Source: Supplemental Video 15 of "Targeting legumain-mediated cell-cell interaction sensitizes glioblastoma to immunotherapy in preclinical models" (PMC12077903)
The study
The authors ask what the protease legumain, made by tumour-associated macrophages, does in macrophages and in glioblastoma cells, using cultured cells, inhibitors, shRNA knockdown and mouse tumours.

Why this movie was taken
It is one of three (Videos 13-15) of human THP1 macrophages expressing either a control shRNA or one of the LGMN shRNAs. By order it is probably an LGMN shRNA line, but neither the caption nor the frames say which. Cells in 96-well plates were imaged in an Incucyte live imaging system every 15 min for 24 h; the 97 frames fit this. It is a single grey transmitted-light panel with no fluorescent marker described. The coloured overlay is from TrackMate, software that detects and follows single cells: circles appear to mark detected objects and thin lines their tracks. The colour key is not given; colour runs from blue at left to red at right across the field. No clock or scale bar is printed.

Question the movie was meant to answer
How do these macrophages move over time, and does their speed depend on LGMN?

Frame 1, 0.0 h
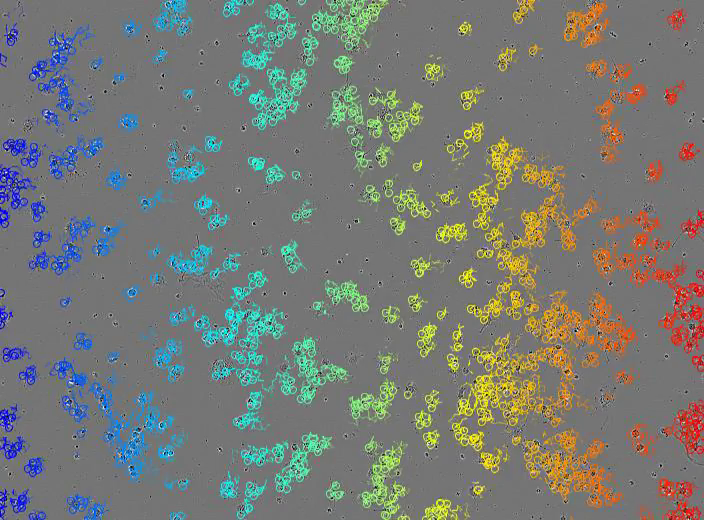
These are human THP1 macrophages, derived from a monocytic leukaemia line, crawling on the floor of a plastic well. A crawling macrophage pushes its front forward by branched actin assembly, grips the surface through integrins and pulls up its rear with myosin II. With no chemoattractant gradient described, the expected behaviour is a wandering walk with frequent turns. Legumain is an asparaginyl endopeptidase that works mainly in the acidic endolysosome but can also be secreted. In other systems it processes cathepsins, activates pro-MMP2, degrades fibronectin and binds integrin αvβ3 (PMC9788469), so losing it could plausibly alter adhesion, matrix handling or signalling to the cytoskeleton. The experiment asks whether its knockdown changes speed; this line is probably a knockdown, but that is unconfirmed.

At the start the macrophages are spread unevenly, many in loose clusters of a few to dozens of cells with bare substrate between them; cells and their tracks mark less than a fifth of the field. They probably settled or adhered together, since THP1 cells tend to clump. Track lines are already drawn around the cells at time zero, when there is no past movement to show, so they must include each cell's coming path. Most stay within a few cell diameters and point in no common direction, suggesting local exploration. The small unmarked specks between clusters are probably debris or dead-cell fragments.

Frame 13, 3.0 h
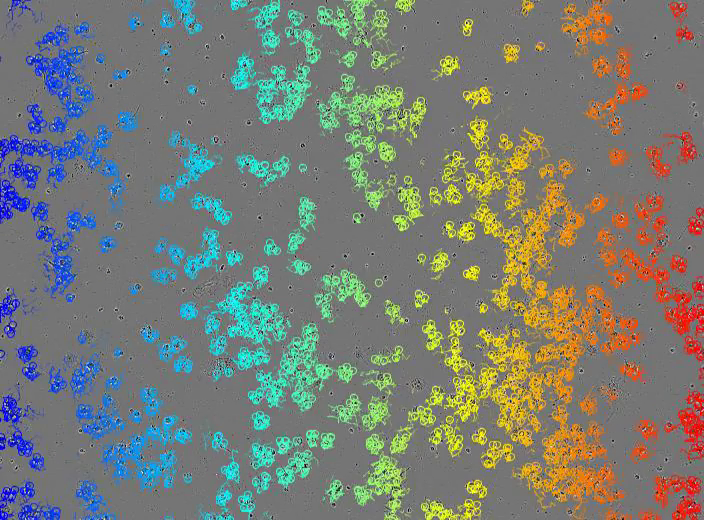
The macrophages are rearranging locally rather than migrating together. Over three hours most groups stay in recognisable places while their outlines change: separate groups near one edge link into a nearly continuous band, and gaps within the densest region narrow as cells shift between neighbours. Isolated cells remain mostly close to where they began. This fits unguided crawling, in which Rac-driven protrusions form and retract on several sides and cell-cell adhesion probably slows departure. Directed migration would have moved neighbouring groups the same way, and they do not.

Several lone cells carry three or four overlapping circles, so the circles are not a cell count, and some short tracks may follow textured spots within one cell. Fuller overlay therefore need not mean proliferation. A few flat, textured, untracked patches may be well-spread macrophages.

The lines change between frames, so they cover a limited time window. Without the control, these paths cannot show a legumain effect.

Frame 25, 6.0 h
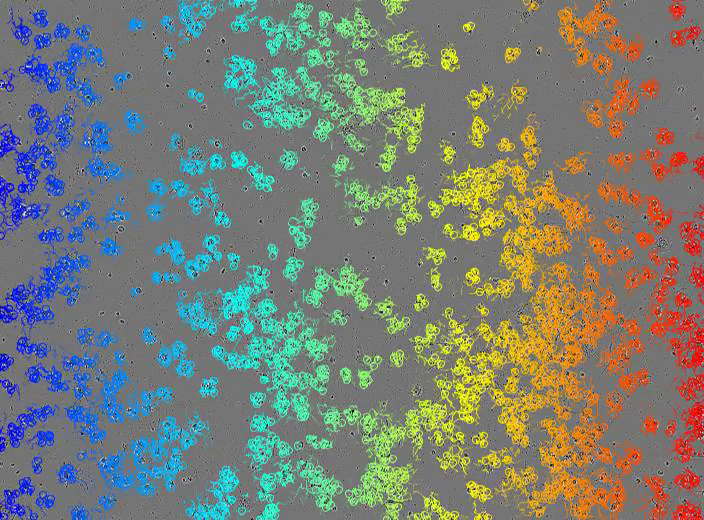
The macrophages keep reshuffling between neighbouring groups, and their contacts look temporary. The chain of cells that had linked up near one edge by 3 h has broken into smaller clusters, while the gap between the densest region and the groups beside it has partly filled from several sides. This happens gradually, with no sudden burst and no shared direction. It fits crawling cells making and releasing integrin and cell-cell adhesions, so that groups both merge and loosen.

Movement is uneven: several isolated cells in the sparse area above the dense region have hardly left their places in three hours. They may be firmly anchored, weakly polarised or unhealthy; alternatively, cells in groups may be stimulated by neighbours' secreted chemokines, but neither is shown here.

The marked area grows by about a quarter, from 26% to 32% of the field. A stationary lone cell does not gain marking over these hours, so repeated detection does not simply build up on every cell. Spreading, loosening of overlapping groups and some division could each contribute; none is resolved. Single cells still hold several circles, which makes track-based speed a cautious measure.

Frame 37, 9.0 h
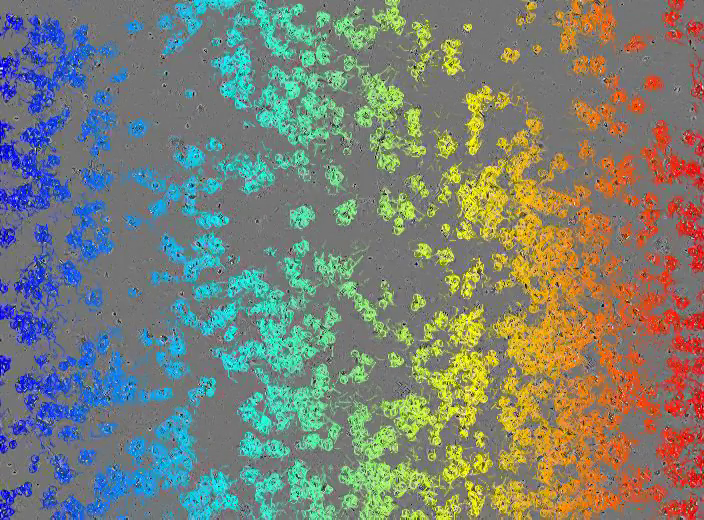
The macrophages in the densest region are spreading into the bare strip that separated them from the cells along the nearest edge. Around 6.5-7 h, slender, stretched cells appear in this strip; by about 7.5 h cells bridge its upper part, and by 9 h only patches of open substrate remain lower down. Elongation suggests that some cells have polarised, with an actin-driven front and a trailing rear. Cells appear on both sides of the gap and elsewhere clusters simply regroup, so random dispersal from a crowd, perhaps helped by contact repulsion, explains this better than a common attractant.

Motility remains uneven. At least two flat, textured, untracked patches stay in place as neighbours rearrange, consistent with well-spread, firmly attached macrophages, and several lone cells in the sparse area above still hold position.

The marked area rises from 32% to 39% of the field; division alone would need cells to double in roughly ten hours, so spreading and extra detections probably add to it. At 8 h the whole field, debris included, jumps sideways by about one circle's width for a single frame and returns. No cell moved that step, but tracks spanning it could break, swap or gain false speed.

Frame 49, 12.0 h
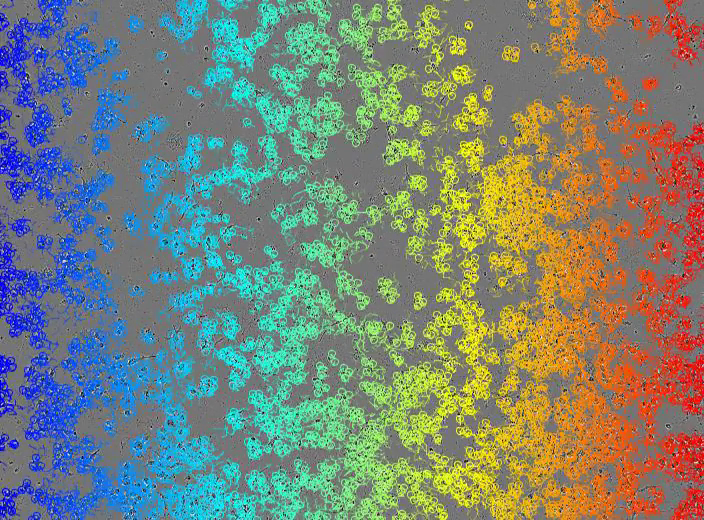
The macrophages continue to spread through the open substrate, linking separate groups into a looser network. Two small, isolated groups in the central clearing become part of a larger cluster by 12 h, and cells fill much of the gap between neighbouring groups in the lower left. Nearby, a slanting chain thins and breaks up between about 10 and 11 h. Joining and separating at once again suggests short-lived adhesions and unguided crawling, without a shared direction. A few lone cells near the upper edge still barely move, so inactivity lasting hours is probably a real difference between cells.

The flat, textured patches now differ. One loses its outline by about 11 h as tracked cells come up against it, while the patch inside the dense region stays in place through 12 h as its neighbours close in. The second still fits a firmly attached macrophage, though stuck debris is possible.

The sudden scatter of circles at 10.5 h is a displacement of the whole field: cells and debris shift together by about two and a half circle widths for one frame and return by the next. It is a stage or frame-alignment jump, not a motility burst, and tracks linked across it would carry false speed.

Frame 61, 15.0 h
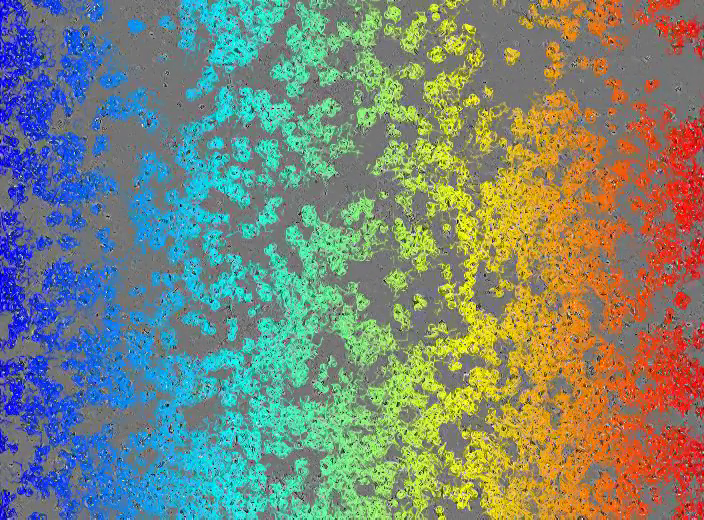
The macrophages keep trading one set of contacts for another, so the network seen at 12 h is already being remodelled. In the centre, a thin bridge of cells between two neighbouring groups is lost by about 13.5 h. The cells on one side consolidate with the larger mass below, those on the other gather into a compact cluster by 14.5 h, and a bare corridor opens above them. Cells therefore vacate substrate as well as invade it, as expected if short-lived adhesions let crawling cells cohere and then let go.

In the densest region, the compact patch blends into its surroundings as neighbouring gaps fill, consistent with continued outward dispersal. By contrast, a small cluster within the central clearing and a few lone cells near the upper edge hardly leave their places, strengthening the case for lasting differences in motility or attachment.

Marking is again denser at 15 h, partly from extra detections, so neither proliferation nor faster crawling can be inferred.

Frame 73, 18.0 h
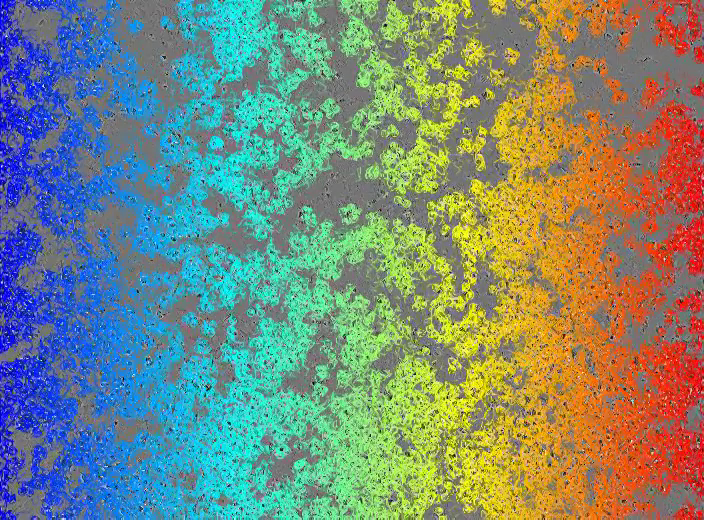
The macrophages are still spreading and joining their neighbours, so open substrate is shrinking to a few enclosed clearings. Two groups bordering the central clearing join gradually into an arch by 18 h, and along the left margin separate clusters merge while cells bridge much of the strip beside them. Yet a diagonal corridor through the centre stays bare, and gaps beside the dense region shift rather than simply close. This fits random dispersal with repeated adhesion and release; no common direction emerges.

The small central cluster keeps its place until its neighbours spread onto it at about 16-17 h, after which its own movement can no longer be followed. At least two lone cells near the upper edge keep their places within a fraction of a cell diameter, until crowding reaches them near 18 h. The untracked, textured patch inside the dense region also stays, possibly a well-spread macrophage.

Marked area rises steadily, from 57% to 67% of the field. Flattening, division and extra detections may each contribute; no single division is resolved. Crowding also makes track swaps likelier, so legumain's effect on speed remains undecided.

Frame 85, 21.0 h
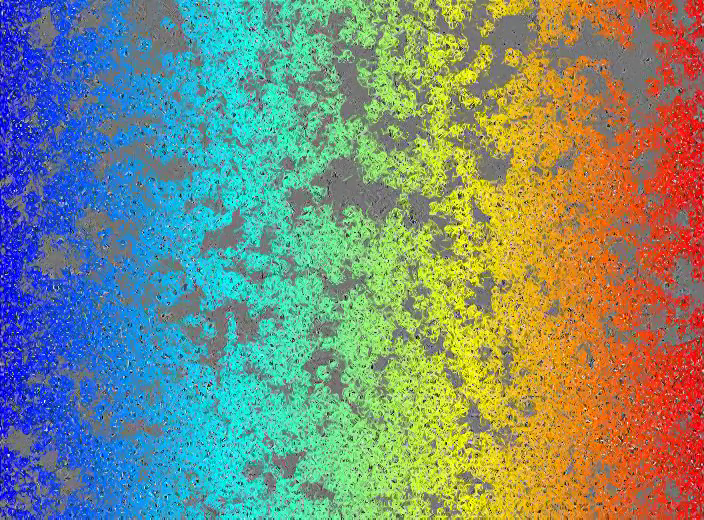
The macrophages are breaking the central corridor into separate clearings by advancing from both banks. Cells left and right of it meet across its upper part by about 20 h and stay joined at 21 h. On the lower bank, two small outlying clusters are gradually absorbed into the arch, and the pocket beneath the arch largely fills. Opposing banks closing on each other fit cells dispersing into free space and re-adhering on contact, rather than following one gradient. Open patches persist near the upper right, so coverage remains uneven.

Marked area rises again across the field, from 67% to 77%. If these THP1 cells were differentiated with phorbol ester, which is not stated, few would enter S phase (PMC7347797), making spreading, rearrangement and extra detections likelier; otherwise division could contribute.

At 20 h the tracks look streaked together because the whole field, debris included, moves sideways by about one circle's width for a single frame, then returns. This is a field displacement rather than a change in motility, and it could add false speed. Legumain's effect still cannot be judged without the control.

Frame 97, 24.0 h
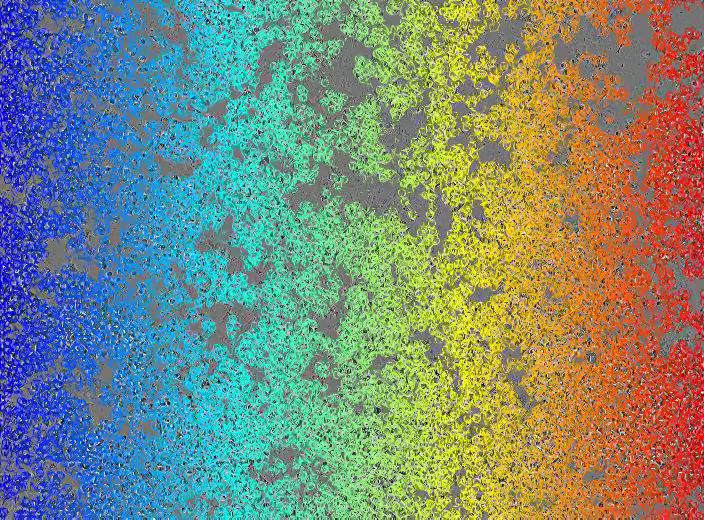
The macrophages keep exchanging neighbours, but spreading no longer closes the gaps. Larger clearings had been shrinking until about 22 h; from then to 24 h they hold near an eighth of the field, because cells vacate some places while filling others. Cells around the central clearing draw back at its ends: by about 23 h a small side pocket has opened into it, and its opposite end extends as a narrow arm between cell groups. The bridge above it holds. Higher up, cells loosen from about 22.5 h, leaving small clusters isolated in a wider clearing by 24 h, while strips near the left margin partly fill. Gain in one place and loss in another fits integrin and cell-cell adhesions forming and releasing during unguided crawling, with cohesion probably pulling some groups tighter.

Where cells have left, the substrate looks as smooth as in older clearings, so these openings are not merely lost tracks. No division or shared direction is resolved.

Track marking thins over the last two hours, probably because the lines include coming movement and run out as the recording ends, not because cells slowed. Any legumain effect on speed requires comparison with the control, preferably with detections checked.

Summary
Human THP1 macrophages, probably an LGMN-knockdown line, rearranged by what looks like unguided crawling: actin-driven protrusion, integrin grip and myosin-driven retraction, mechanisms known from other work and not imaged here. At 0 h they lay in loose clusters on mostly bare substrate. From 3 to 6 h groups linked and split while several lone cells stayed put. By 9-12 h cells from the densest region and its neighbours had bridged the bare strip between them, and groups formed a loose network. By 18 h open substrate had shrunk to enclosed clearings, which cells advancing from both banks divided further by 21 h. From 22 to 24 h the larger clearings stopped shrinking overall: some widened as cells loosened or drew together while others filled. No shared direction appeared.

The area marked by cells and their tracks rises about fourfold by 22 h, and similarly (four- to fivefold) in the two companion movies. Spreading and division could contribute substantially, with some repeated detection. Late settling onto open substrate finds little support, since new objects rarely appear far from existing cells. Passive drift of weakly attached cells is an alternative to crawling.

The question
The movie answers this partly. It shows how the population moves: dispersed clusters at 0 h, regrouping at 6 h, a network at 12 h, enclosed clearings at 18 h and uneven coverage at 24 h. Movement is local, differs between cells and lacks a common direction.

It does not show whether speed depends on LGMN. The shRNA is unnamed, and no scale or speed readout is given; track colour follows position across the field. Compared at matched density, the pattern of occupied ground in Videos 13, 14 and 15 is remodelled at nearly the same rate (correlation about 0.8 after 1 h, 0.5 after 3 h, 0.3 after 6 h). That coarse measure, smoothed by drawn tracks, cannot exclude a difference in single-cell speed. In another study LGMN knockdown roughly halved transwell invasion by PMA-treated THP1 cells (PMC6930372), a different assay. Duplicate circles and whole-field jumps at 8, 10.5 and 20 h make track speeds doubtful unless drift is corrected; the companion movies have jumps too, most in Video 13.

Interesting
1. Occupied area rises strongly to 22 h in all three lines, so the rise is not specific to this one. Marking on two stationary lone cells does not build up with time, so repeated detection alone is an unlikely cause; division and flattening remain. A nuclear reporter with EdU labelling would count cells and DNA synthesis.

2. A few lone cells near the upper edge barely move between 6 and 17 h while nearby groups rearrange. They could be firmly attached, poorly polarised or dying. I am confident of the immobility, not of the cause. Viability dye, LifeAct and paxillin imaging would separate these.

3. Clearings persist and locally reopen, notably at the ends of the central clearing and above it after 22 h. Cell-cell cohesion may compete with dispersal; uneven substrate is an alternative. I am fairly sure of the reopening, unsure of the mechanism. Blocking LFA-1 or ICAM-1, which support homotypic leukocyte adhesion (PMC10886500), on uniformly coated wells would test it, in control and knockdown lines.

